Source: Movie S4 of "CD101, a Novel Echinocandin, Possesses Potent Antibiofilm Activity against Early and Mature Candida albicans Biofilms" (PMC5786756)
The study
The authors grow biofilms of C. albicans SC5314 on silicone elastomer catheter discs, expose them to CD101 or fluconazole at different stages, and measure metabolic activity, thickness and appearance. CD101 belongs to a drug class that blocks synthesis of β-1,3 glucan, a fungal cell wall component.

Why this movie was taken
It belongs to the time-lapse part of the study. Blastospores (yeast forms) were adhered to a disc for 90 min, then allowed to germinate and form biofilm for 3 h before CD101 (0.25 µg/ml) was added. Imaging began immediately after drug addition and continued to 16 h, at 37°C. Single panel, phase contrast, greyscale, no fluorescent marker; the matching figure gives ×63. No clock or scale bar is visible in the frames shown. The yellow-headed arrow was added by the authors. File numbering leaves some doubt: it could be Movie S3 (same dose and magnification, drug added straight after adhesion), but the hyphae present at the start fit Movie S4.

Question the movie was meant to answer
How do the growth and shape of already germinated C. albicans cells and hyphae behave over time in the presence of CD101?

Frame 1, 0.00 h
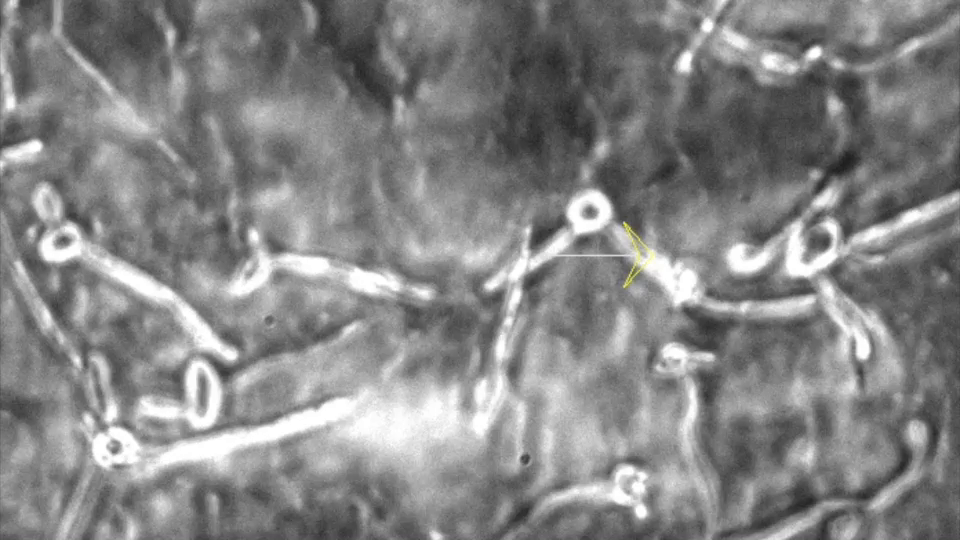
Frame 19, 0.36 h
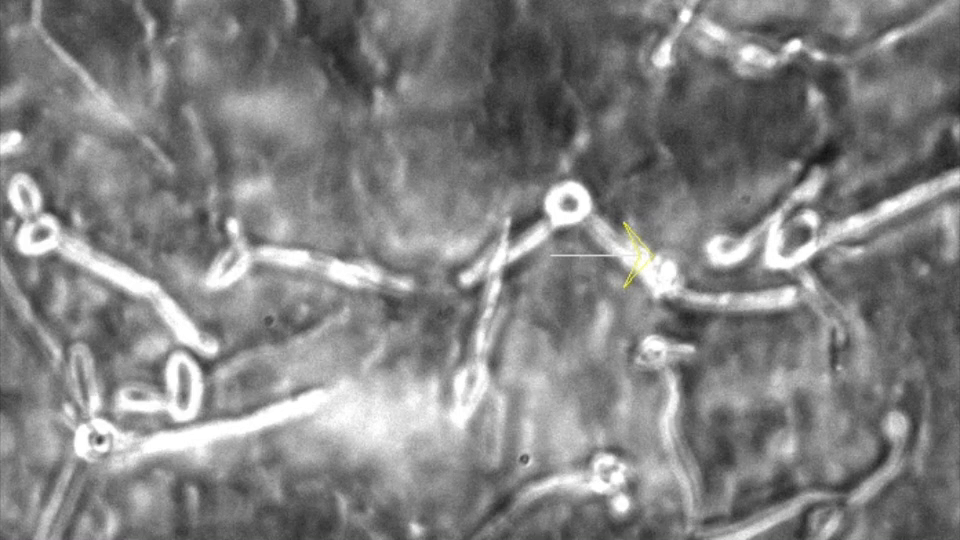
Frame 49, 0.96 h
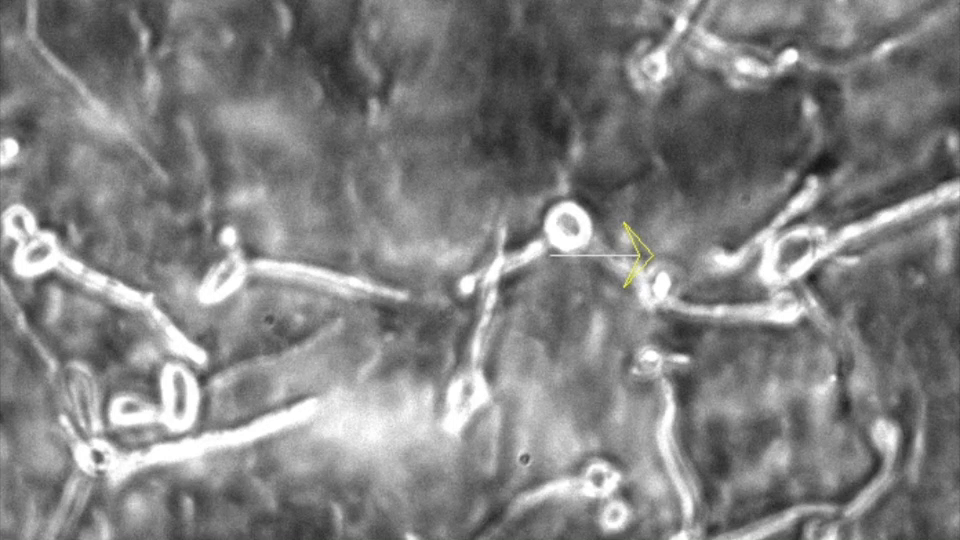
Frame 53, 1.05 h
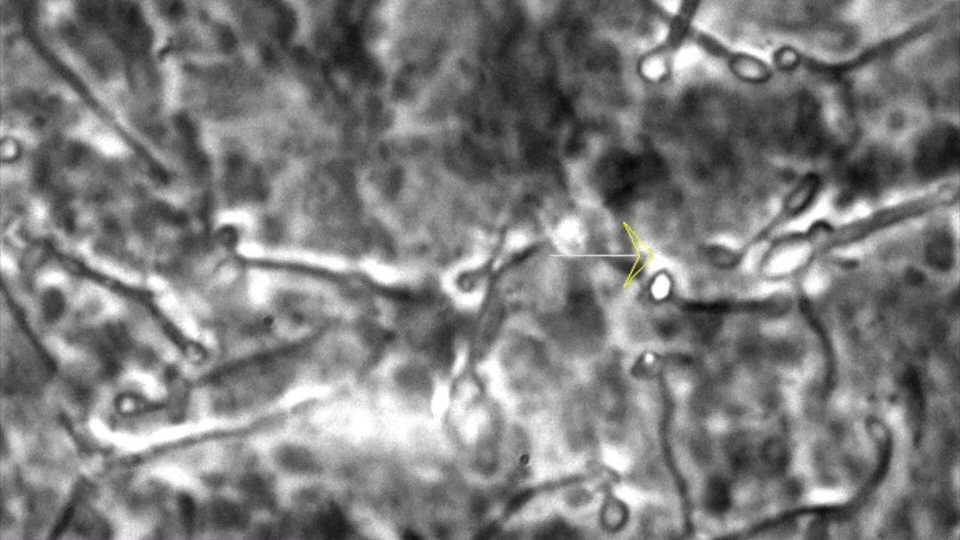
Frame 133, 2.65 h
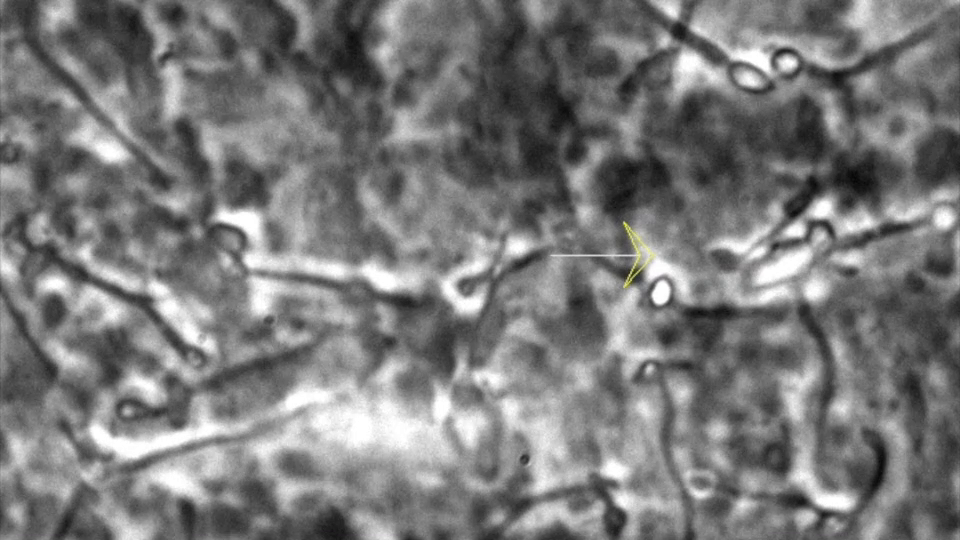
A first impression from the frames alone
Pre-existing mother cells fail although narrow tubes, including their tips, persist. Frames: several mother cells present at the first frame lose their bright bodies between about 1.1 and 2.1 h, while most tubes stay visible to 16 h. The round mother cell left of the arrow looks larger before it goes. This does not fit neatly with the notes' idea that only the newest wall gives way, because mother-cell wall was made before the drug. Established knowledge: at equal turgor and wall thickness, wall tension rises with radius, so wide round cells carry more stress than narrow tubes. Inference: cell radius, or wall loosening for bud and branch sites on mother cells, may decide who fails as much as wall age does. Focus and detachment confound the early losses.

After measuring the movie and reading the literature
Two yeast cells empty early; tips not spared
After a wall-blocking drug, 2 of about 10 original yeast cells in one movie appear to empty suddenly within two hours, but much of the apparent loss of mother cells is a focus change, and young buds and tube tips also swell and fail.

Tests that would settle cause (viability dye, wall-age label, 3D imaging, septum stain, osmotic stabiliser, failure time against radius) are not available here or were not run, so cause stays untested.

A Candida germling is an original yeast mother cell with narrow tubes, and sometimes buds, grown from it. The first reader saw mothers vanish at about 1 to 2 h after CD101 while tubes and tips stayed, and proposed that width or bud sites matter as much as wall age.

Much of the vanishing is optical. Between frames 51 and 53 the microscope was refocused: the field shifts and tubes turn from bright to dark in one step. Two large bodies (F, G) go exactly there. Dark outlines of tubes afterwards do not show that they are alive.

After the refocus, 2 of about 10 likely mothers dim abruptly: A at frames 53-61 and D at 85-93. None of 400 random patches fell as far as A, two fell as far as D. A small ghost stays where A was, against detachment. Several other mothers fade gradually. Two cautions count against this: one intended control, tipF, also fell at A's step, and other patches shifted around D's step. A is firmer than D.

Young parts fail more often in my hand-picked set: six, including C, D bud, H bud, bud780, the upper E cell and one swollen tip. C, the upper E cell and buds on H and D enlarge in the first hour under drug, although the paper says growth stops within minutes. Of five tips viewed, one is lost and one balloons, so the clause 'including their tips persist' does not hold generally.

In S3, six chosen structures give a similar mix: two tips balloon, one round cell enlarges and turns granular, another stays bright, and one mother loses contrast with its tube. The untreated movie was only viewed, and no matched untreated 3-h movie is supplied.

Radius as the main rule is not favoured, but was not tested. 'Only new wall fails' is strained by A and D, but a bud or branch site could rescue it: a growing bud lies beside D, none is visible on A. The order in pair D, mother 1.4 h before bud, suggests separate compartments, in one pair only.

The source reports bulging from 2-3 h and burst tips at 8-10 h, and Fig. 6 compares two focal planes of this field. Greater sensitivity of blastospores than filaments to caspofungin is published (PMC5036395), and separate compartment lysis is known in Aspergillus (PMC12884456). What is left as new is small.

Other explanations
1) Radius decides. FOR: A, a large round cell, goes first. AGAINST: small buds and narrow tips also swell and fail (S3 tip490 and tip295); K here and cell520 in S3 stay bright. A fit of failure time against radius was not run, so it is untested rather than refuted. About 10 % as the main rule.

2) Focus or detachment only. FOR: the refocus accounts for F and G and for most dimming of tubes; smaller shifts accompany A and D mother. AGAINST: A's fall is 3-4 times that of any other measured patch in the step, C falls with neighbours unchanged, and a remnant stays at A and C. About 15 % as a full explanation for A and D.

3) Only new wall fails. FOR: 6 young or growing parts fail against 2 clear mothers. AGAINST: A and D mother, both present at frame 1; but a hidden bud or branch site on either would rescue it. About 20 %.

4) Mother empties because its bud bursts. AGAINST in D: mother dims at 85-93, bud swells until 153-161, one pair only. Mother745 dims gradually while bud780 brightens, so flow into a bud is possible there.

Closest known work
Nearest: PMC5036395 (opened at passages): C. albicans blastospores die more than filamentous cells in 0.05 ug/ml caspofungin at 3 h. Same: yeast form more sensitive to an echinocandin. Differs: separate populations, dyes, programmed-death framing. Left as new: only the order within one germling, seen in one pair (D).
PMC12884456 (opened at passages): C. albicans hyphae lyse about 4 h into caspofungin, yeast cells bud and lyse; in Aspergillus the apical, subapical and basal (spore) compartments can lyse separately. Differs: drug and setting; no mother-cell ranking in the passages read.
PMC5786756 (source, opened): bulging and burst cells with CD101.
PMC8706178 (opened at passages): fission yeast lysis under echinocandins; wall failure described at growth and separation sites.
PMC2271054 (opened at passages): chitin-rich salvage septa near the mother-bud neck.
PMC13321839 (abstract only): Aspergillus tip lysis.
Kaneko et al. (micafungin time-lapse): read only as cited in the source.

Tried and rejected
F and G as early failures: rejected, they vanish at the refocus. Enlargement of A as pre-lytic swelling: unproven. tipF as control: failed, it dims steadily. Automatic lumen areas: unreliable, including bud780 (275 to 1636 px in one step by threshold leakage) and the last C value (1165 to 680 before loss); the bud780 statement now rests on grey level and images. The earlier statement that most failing mothers bear a bud is withdrawn: it is 1 of the 2 abrupt cases. The upper E cell was growing and is now counted as a young part, not a mother. S3 widths: noisy and window-limited (tip490 11 to about 30-50 px); cell520 widths do not track the cell. First ring-measurement script failed. No full count by cell type: overlapping cells, one plane, no viability marker.

